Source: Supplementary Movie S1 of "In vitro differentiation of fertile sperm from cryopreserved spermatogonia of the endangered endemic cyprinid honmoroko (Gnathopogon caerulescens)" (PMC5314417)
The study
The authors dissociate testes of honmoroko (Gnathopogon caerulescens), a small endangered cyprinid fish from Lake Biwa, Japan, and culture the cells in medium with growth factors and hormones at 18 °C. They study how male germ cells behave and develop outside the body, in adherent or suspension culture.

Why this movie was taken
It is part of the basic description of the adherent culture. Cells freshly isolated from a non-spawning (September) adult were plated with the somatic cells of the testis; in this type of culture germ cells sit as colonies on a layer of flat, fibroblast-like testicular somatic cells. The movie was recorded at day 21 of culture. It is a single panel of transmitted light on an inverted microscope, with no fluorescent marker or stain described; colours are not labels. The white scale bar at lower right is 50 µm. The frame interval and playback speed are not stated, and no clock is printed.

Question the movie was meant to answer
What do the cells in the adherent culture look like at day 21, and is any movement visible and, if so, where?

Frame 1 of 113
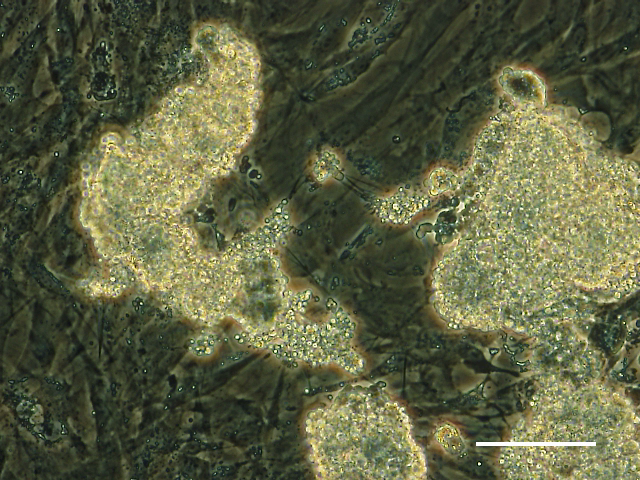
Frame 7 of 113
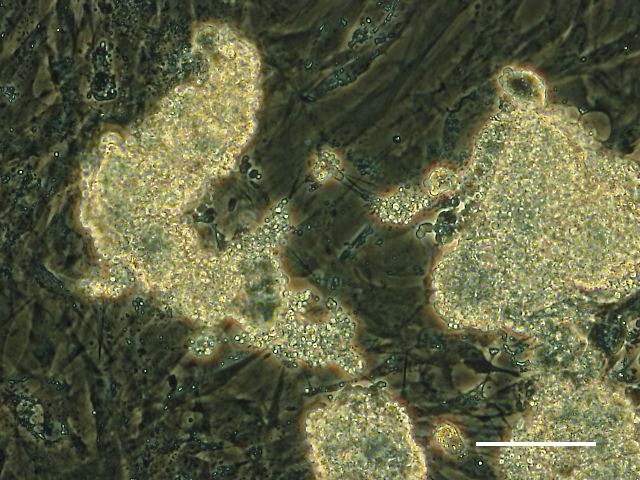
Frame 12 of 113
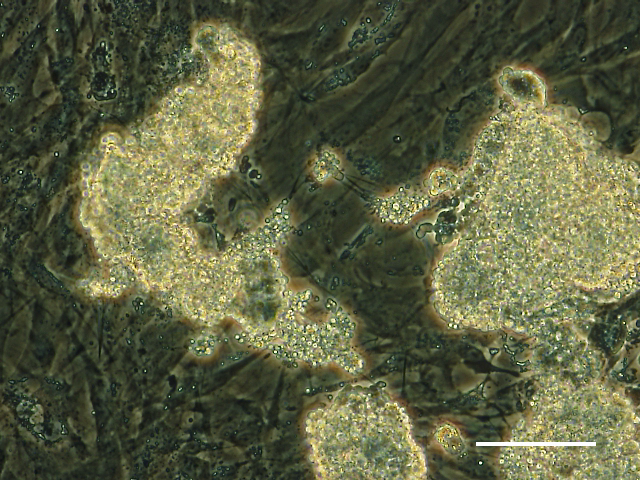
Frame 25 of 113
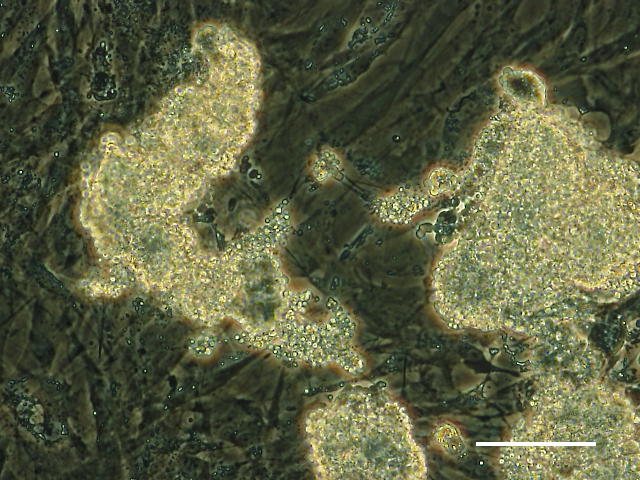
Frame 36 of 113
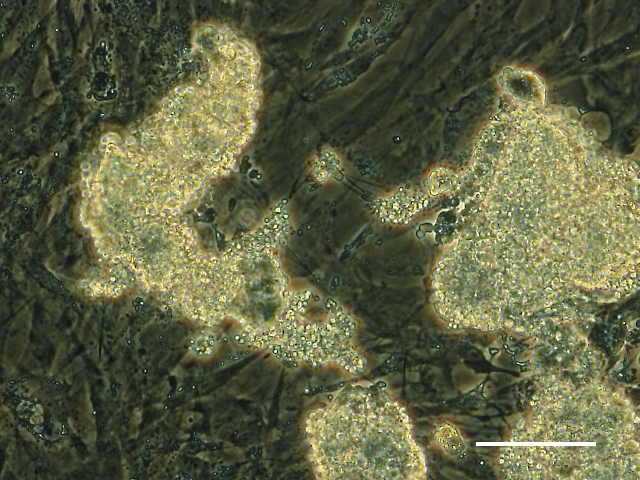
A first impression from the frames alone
Marginal germ cells are agitated throughout the movie, with no sign of an activating stimulus and no cell released. Frames and earlier notes: small round cells rock by tenths of a micrometre and return, from first frame to last, and none swims free. Established: in cyprinids, seminal-plasma osmolality near 300 mOsm/kg keeps mature sperm immotile, and dilution in fresh water triggers a brief swim. Inference: if the medium is near body osmolality, these cells may be spermatids or new sperm beating weakly before osmotic silencing is in place, cells with a lowered activation threshold, or cells activated by a factor in the medium such as its ion balance. The movie's real duration is unknown, so persistence cannot be compared with the usual swimming time. The legend identifies motile sperm, so the open point is why they move without activation.

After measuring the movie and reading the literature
Attached sperm-stage cells quiver but do not swim
In one clip of a three-week fish testis culture, small cells at the loose colony edges tremble throughout and no swimming cell was detected; the paper itself labels the clip as motile sperm, and it cannot show whether the trembling is tail beating or thermal jiggling.

The decisive test is missing: nothing was fixed or treated with an inhibitor, and the clip has no clock. The one test of active beating that the file allows, a search for rhythm, came out negative. What follows is therefore firm on where things move and weak on why.

The first reader saw cells at the loose colony edges tremble from start to end, with none set free. The pixels agree. The image is steady. Flicker is raised in 5 of 5 marginal regions over 3 of 3 colony cores, two to four times, and does not fade. In 110 tracked marginal cells the one-frame movement is about 0.04-0.11 um, against 0.01-0.02 um in 228 core spots (rescaled). Two limits apply: the right arm is barely above the cores once contrast is allowed for, and the separate cluster of 9 cells between the colonies moves little.

No swimming cell was detected. A detector that recovered 95-100% of added synthetic swimmers, and rose sharply after water in S4 and S5, found in S1 mainly sites that flicker repeatedly; 16 single events were not examined one by one.

Some thin dark strands at the margins also move. Six chosen from the motion map exceed controls, but only one swings more than 0.2 um, and it moves with one neighbouring group of 15 cells. In an unselected test only 3 of 17 strands near colonies exceed all 38 far ones. Flagella are arrowed at such margins in Figs 2 and S2, so these may be sperm tails, but nothing in the movie marks them. S2 repeats the restless rim and still core.

Cause: weak tail movement of attached sperm, about 50%, and thermal rocking, about 42%. Free sperm before water diffuse further per frame than these cells move, so amplitude alone proves nothing. Shaking is unlikely, because distant clusters are uncorrelated.

The puzzle of motion without activation shrinks. Before water the one-frame signal is low in both S4 and S5, and it jumps on dilution, as the paper says. Quivering in place is not activated swimming. The medium's osmolality is unknown to me; a related one is 291-292 mOsm/kg.

The paper already presents the clip as motile sperm, while its Discussion denies acquired motility to attached sperm. The nearest case, PMC9312933, reports slight tail wobbling without normal swimming in another cyprinid culture. The observation is real and ordinary; the proposed mechanisms are untested.

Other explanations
1. Thermal rocking of loosely held cells and soft strands, about 42%. For: amplitude is below free diffusion of sperm before water (0.41-0.50 um per frame, rising as the root of time; 618 and 1082 track fragments); noise-like spectra. Against: the one large strand swing and its coupled group.
2. Vibration or medium sloshing, about 4%. For: a narrow-band map linked distant clusters, but on few frequency bins. Against: broadband correlation of the small cluster with the strand (-0.20, null 0.34) and middle arm (0.11, null 0.35) is inside the null; the floor is still.
3. Full activation by the medium, about 2%. Against: no swimmer signature in S1 with a detector that works in 2 of 2 activated movies; S4 before water lacks it.
4. Contaminants or other, about 2%: no evidence; antibiotics in the medium.

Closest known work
Nearest, opened: PMC9312933, cyprinid Opsariichthys bidens, co-culture sperm with slight wobbling of their tails that could not swim normally. Same behaviour in culture; differs in species and use of a stem-cell line. What is left as new: only a measurement of where the trembling sits in honmoroko.
Source, opened: PMC5314417, same movie called motile sperm, no measurement.
Opened: PMC11075172, zebrafish in vitro sperm start to swim normally in hypotonic water; a related L-15 medium with 22% water and 25 mM glucose is 291-292 mOsm/kg.
Opened: PMC6294815, cyprinid sperm are held still by about 300 mOsm/kg; potassium not essential.
Not opened: PMC2603314 (abstract: medaka motile test-tube sperm).

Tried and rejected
Common beat at 0.12-0.14 cycles/frame: fails noise and circular-shift tests. Narrow-band coherence between three sites: too few bins. First swimmer search by linking capped step size (about 2 um per frame in S1, 5 um in S4/S5), so its 'net speed' maxima cannot rule out fast swimmers; replaced by the validated transient detector. Part of the S4 post-water rise may be flow. Hand-picked strands were biased; an unselected test weakened the claim from 6 of 6 to 3 of 17. Strand C is contaminated by a passing particle. A check scale corrected. S1 frame rate is unknown (S4/S5 are about 7 per second by their clocks).

